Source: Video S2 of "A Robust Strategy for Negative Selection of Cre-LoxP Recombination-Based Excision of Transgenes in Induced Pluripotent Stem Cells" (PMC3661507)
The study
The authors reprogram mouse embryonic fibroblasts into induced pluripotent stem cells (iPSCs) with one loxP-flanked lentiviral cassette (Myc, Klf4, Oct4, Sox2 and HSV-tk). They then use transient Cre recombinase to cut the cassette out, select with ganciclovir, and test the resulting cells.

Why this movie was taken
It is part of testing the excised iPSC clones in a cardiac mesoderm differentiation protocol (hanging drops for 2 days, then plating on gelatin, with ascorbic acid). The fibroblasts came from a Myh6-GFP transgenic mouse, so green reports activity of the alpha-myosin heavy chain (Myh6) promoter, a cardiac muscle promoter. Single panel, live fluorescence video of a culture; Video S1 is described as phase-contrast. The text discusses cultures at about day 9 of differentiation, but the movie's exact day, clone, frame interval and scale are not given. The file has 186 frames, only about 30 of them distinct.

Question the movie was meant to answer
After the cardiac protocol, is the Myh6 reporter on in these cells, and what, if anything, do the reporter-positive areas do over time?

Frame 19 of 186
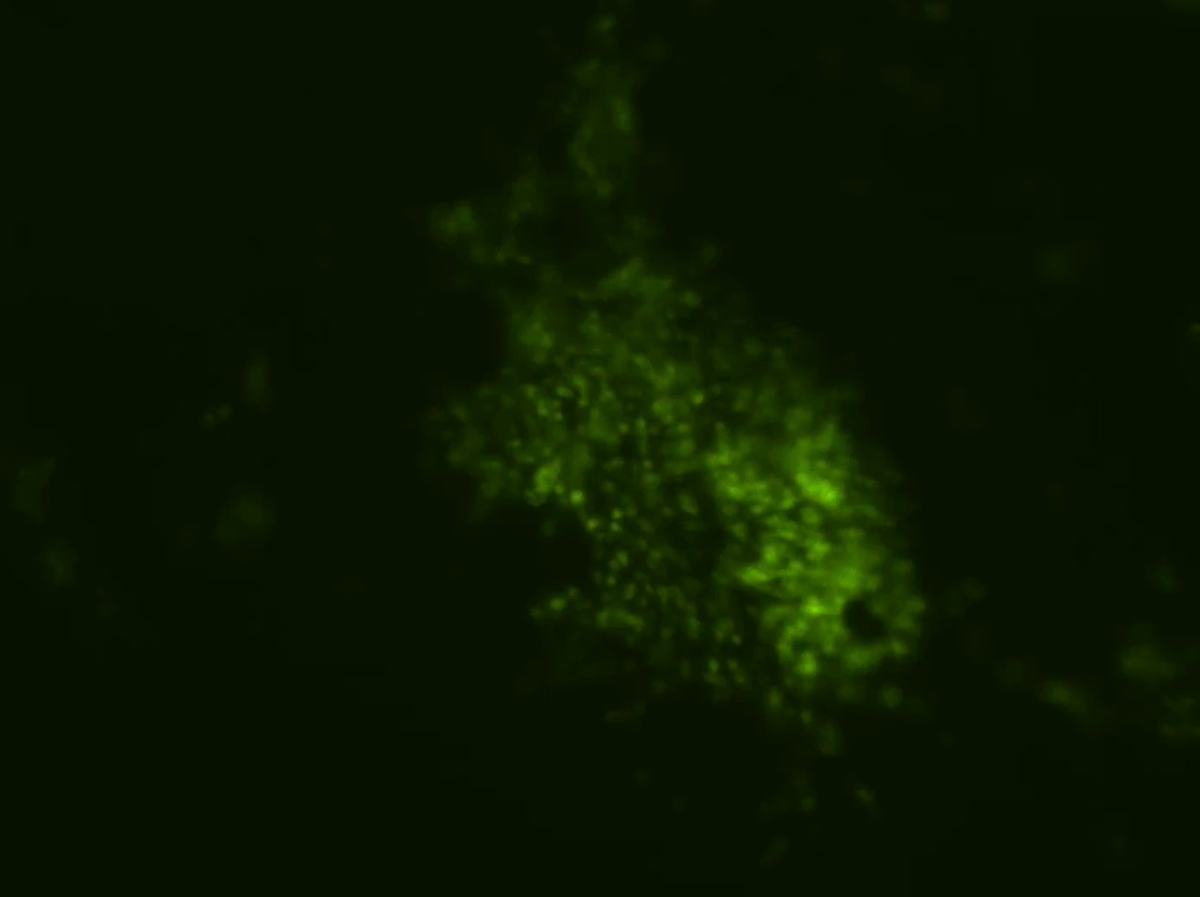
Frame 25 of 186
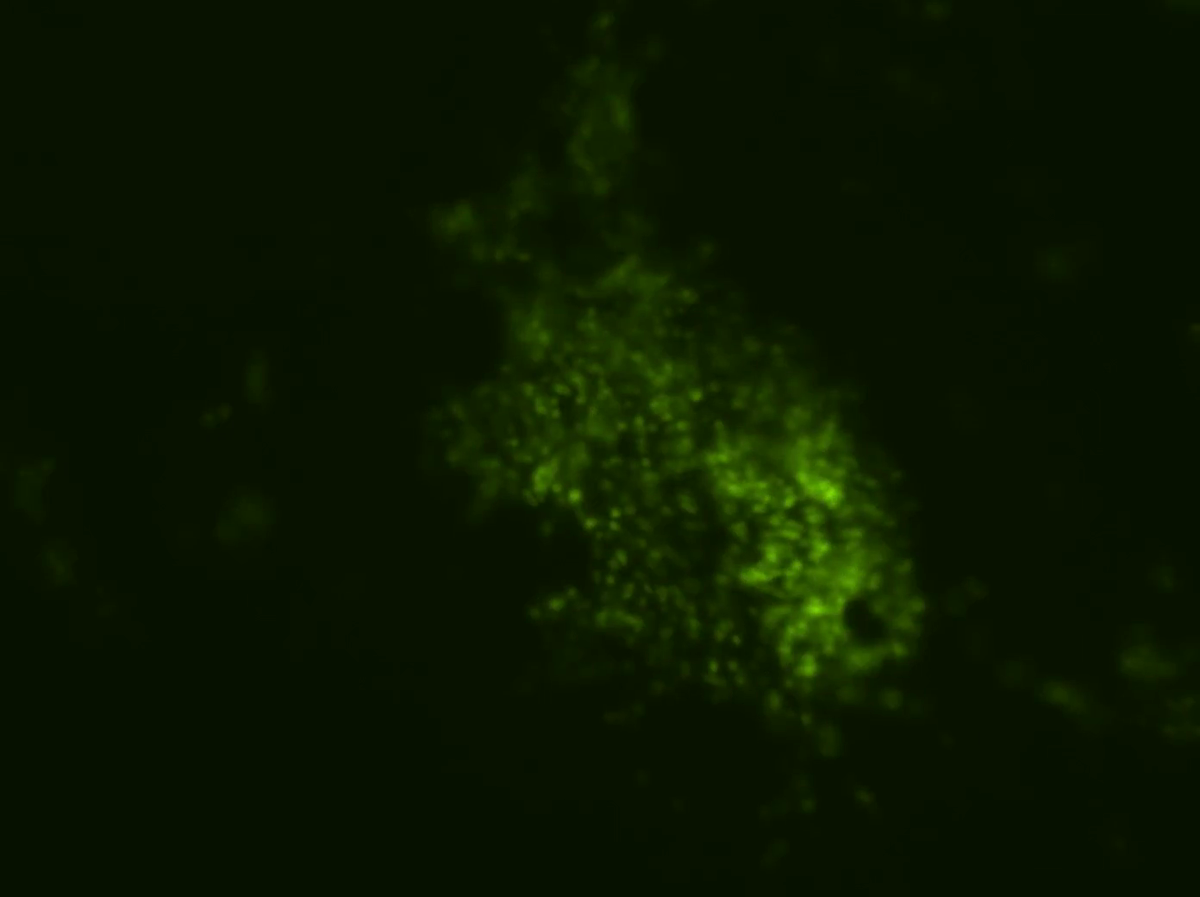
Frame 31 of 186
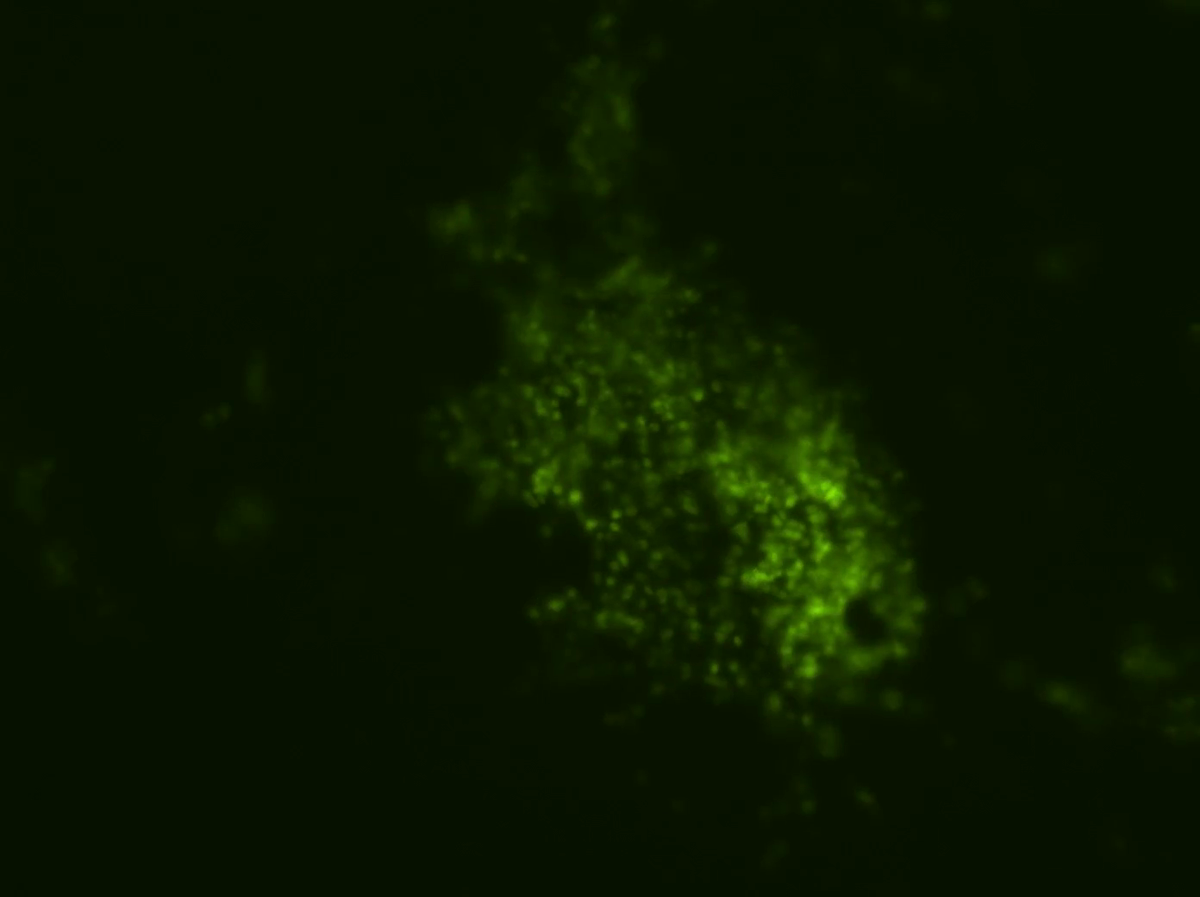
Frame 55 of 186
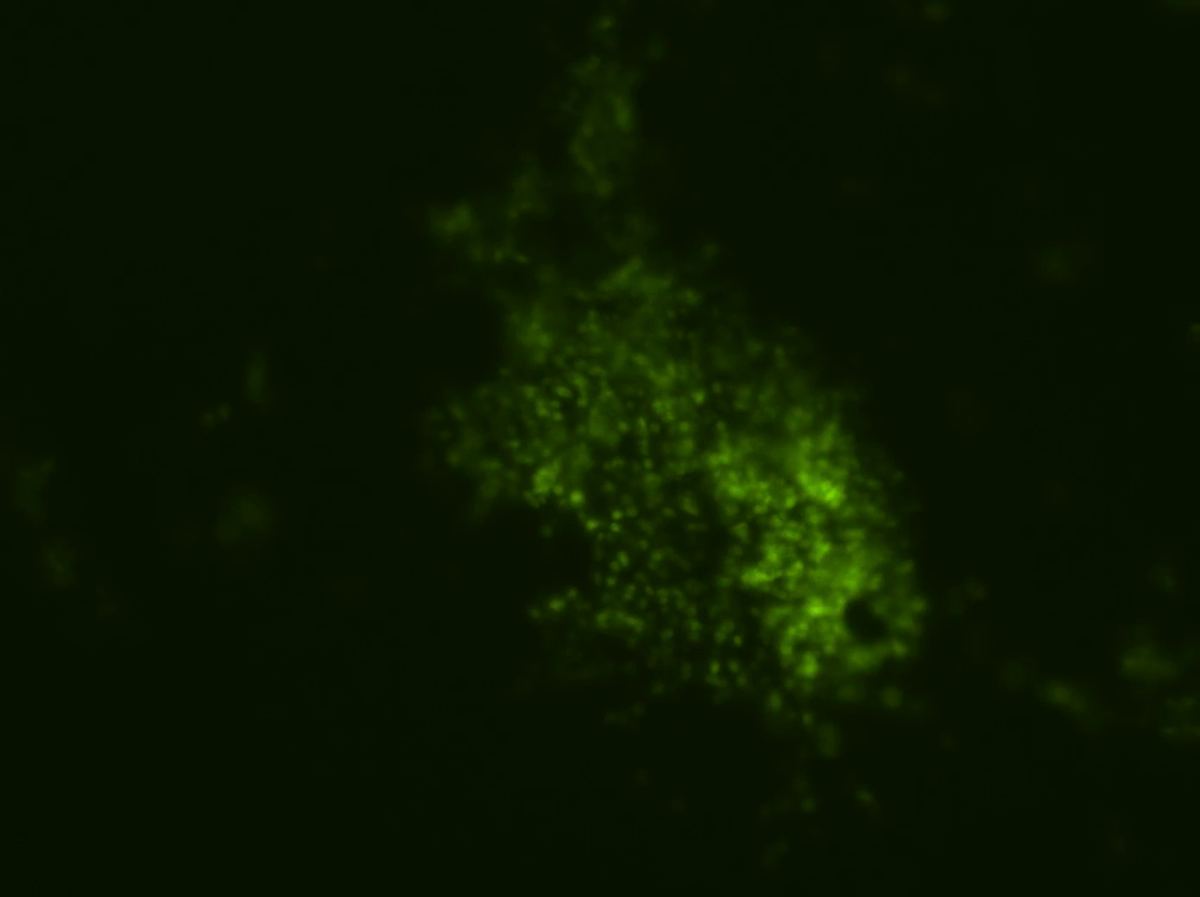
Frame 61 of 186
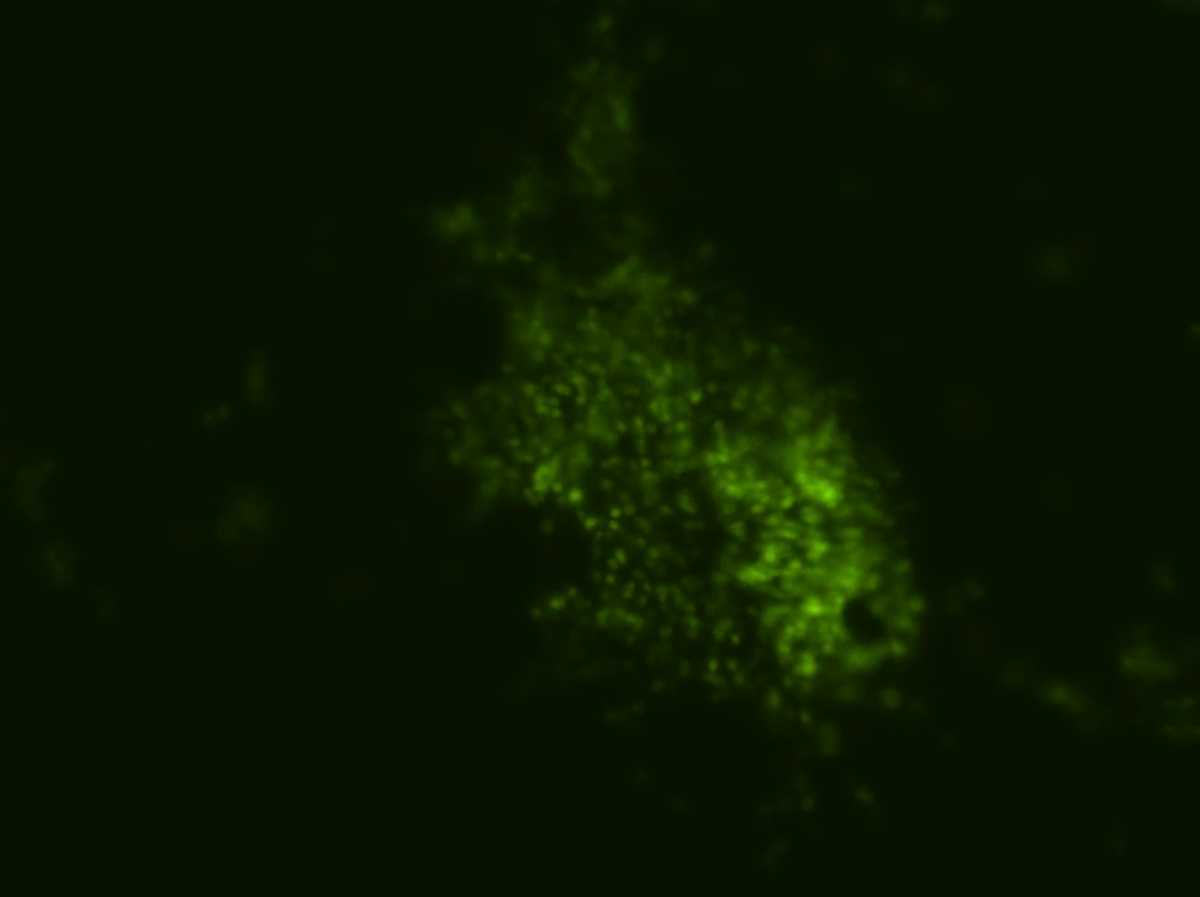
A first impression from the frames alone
One end of the patch contracts late, or stays contracted longer, in beat after beat. Seen in frames: at the onset (55) the narrow end does not shorten, and by 61 it is the most shortened region. At 25 and 139 it is still shortened while the flank has nearly regained its length. A residue also remains there at 103. The same order in separate beats argues against chance blur. Known from other work: excitation slows where a narrow or sparse strand must drive more tissue, and immature cardiomyocytes differ in calcium handling. Inference: slow conduction through a narrow, weakly labelled connection, a different cell type, or looser attachment could cause the lag. The background does not mention mechanical order within a patch.

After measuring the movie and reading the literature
Narrow end of beating patch contracts last
In one beating patch of stem-cell-derived heart muscle, contraction starts on the lower right and the narrow upper end both shortens and relaxes slightly later, much as expected if a spreading signal drives the patch.

What cannot be tested comes first: there is one patch, no voltage or calcium, and no scale or frame interval. The order of contraction can be seen; its cause cannot.

A beating patch of heart muscle shortens because excitation reaches its cells. If it arrived everywhere at once, all regions should start and stop together. The first reader thought that the narrow end of this GFP patch did not. It lags in 4 of 4 testable beats, three clearly and one (97/103) weakly; the fifth beat has no later picture.

The movie gives one new picture per six file frames. The period is about 6.4 pictures, so five beats can be interleaved. At onset (55) the flank has shortened by 1.4% and the narrow end not at all; at 25 and 139 the narrow end keeps about 70-75% of its peak, the flank about 27%. Half-rise is 0.42 and half-fall 0.48 native frames later, positive whichever beat is dropped. A simulated simultaneous beat gave no lag. Against the reader, other regions shorten more at 61. The fold is imperfect, since 133 exceeds 19.

The upper middle is first pulled towards the lower right, then passes rest the opposite way. I infer a second, later contractor.

Video S1 is very probably the same patch. The top is later by the same ratio in 4 of 5 beats; 79-85 goes against, with both pictures after the peak. The flank leads in both informative onset pictures. Folding S1 gave no usable timing.

Spread of excitation from the lower right is the simplest account (about 70%). Timing changes along the same rows as well as upwards, so row readout is not the whole cause, and most of the lag exists before the neck. Two results limit this. The knob is later than a plane through the body predicts in all three comparisons, by two to three times the body scatter; so a neck delay, readout or compression may add to it. And upper regions shorten for slightly longer at every period tried, so regional cell differences remain possible.

The source paper says only that GFP-positive areas beat; Figures 3, 4 and 5 have no time course. The nearest work, PMC7511828, reports staggered contraction and relaxation in human iPSC sheets with electrical recording. What is left as new is one mouse patch with a measured order, hence the low score.

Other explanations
1. Delay at the narrow, weakly labelled neck: 7% as the main cause, about 35% as an extra part of the knob's delay. For: knob is later than the body gradient predicts in 3 of 3 comparisons. Against: upper and left body are already late; half-fall hardly changes across the neck (2.13, 2.11, 2.21).
2. Regional cell type, calcium handling or excitation-contraction delay: 13%. For: duration slightly longer in upper regions, up to 0.37 native frame at the longest period; mismatch between electrical and mechanical order reported in human iPSC sheets (PMC7511828). Against: at periods 6.34-6.42 the difference is at most 0.17. Not testable without calcium.
3. Passive mechanics or looser attachment: 6% for the whole pattern; compression of the knob itself is possible. For: unlabelled tissue moves too. Against: upper body passes rest in the opposite direction.
4. Rolling-shutter readout: 3%. Camera unknown. Against: left-right differences on the same rows (139/133 0.87 vs 0.27; 235/229 0.52 vs 0.11). Could add to the knob's excess.
5. Codec, blur, drift, flow bias: 1%. Against: knob in-block change at most 0.12 vs steps 0.56-1.71 grey levels and null simulation, still left background and independent matching.

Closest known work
NEAREST: PMC7511828 (passages read): motion vectors plus field potentials in human iPSC cardiomyocyte sheets; spontaneous excitation spreads one way, contraction starts at several sites, relaxation starts from the centre; pacing gives contraction and relaxation waves. Same: staggered regional contraction and relaxation in video. Differs: human monolayer, electrodes, fast sampling. Left as new: only that one mouse Myh6-GFP patch shows a right-to-left and upward order with the narrow end last.
PMC6610482 (passages read): narrow-to-wide isthmus causes conduction delay or block in human atrial-like iPSC sheets at fast pacing. Relevant to the knob's extra lag; here beating is spontaneous and slow relative to sampling, no electrical record.
PMC8633008 (passages read): whole-area video kinematics of mouse embryoid bodies; no regional order in passages read.
PMC5754453 (passages read): contraction and calcium by video in small clusters, no regional order in passages read.
PMC10487143 (abstract only): optical mapping of iPSC cardiomyocyte sheets.

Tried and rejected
- Double-sigmoid fit: amplitudes implausible or at bound (6.4, 8.0); top half-fall parameter came out before flank (1.48 vs 1.64), and leave-one-beat relaxation lags ran from -0.32 to 0.77. This went against the reading; replaced by half-height crossings.
- S1 fold: at period 8.26 the flank's half-rise was later than the knob's (2.76 vs 2.38), at 8.01 and 8.33 about equal; knob fall lag 0.57, 0.15, 0.09. Rejected as undersampled, and not counted as support.
- My first statement that the neck adds no special delay: withdrawn after the plane test.
- Patch phase correlation failed on a software argument; replaced by normalised cross-correlation.
- Velocity not computed (no scale or frame interval). Displacement size rejected as a timing measure.
- Null simulation used one noise level and no imposed-lag positive control.

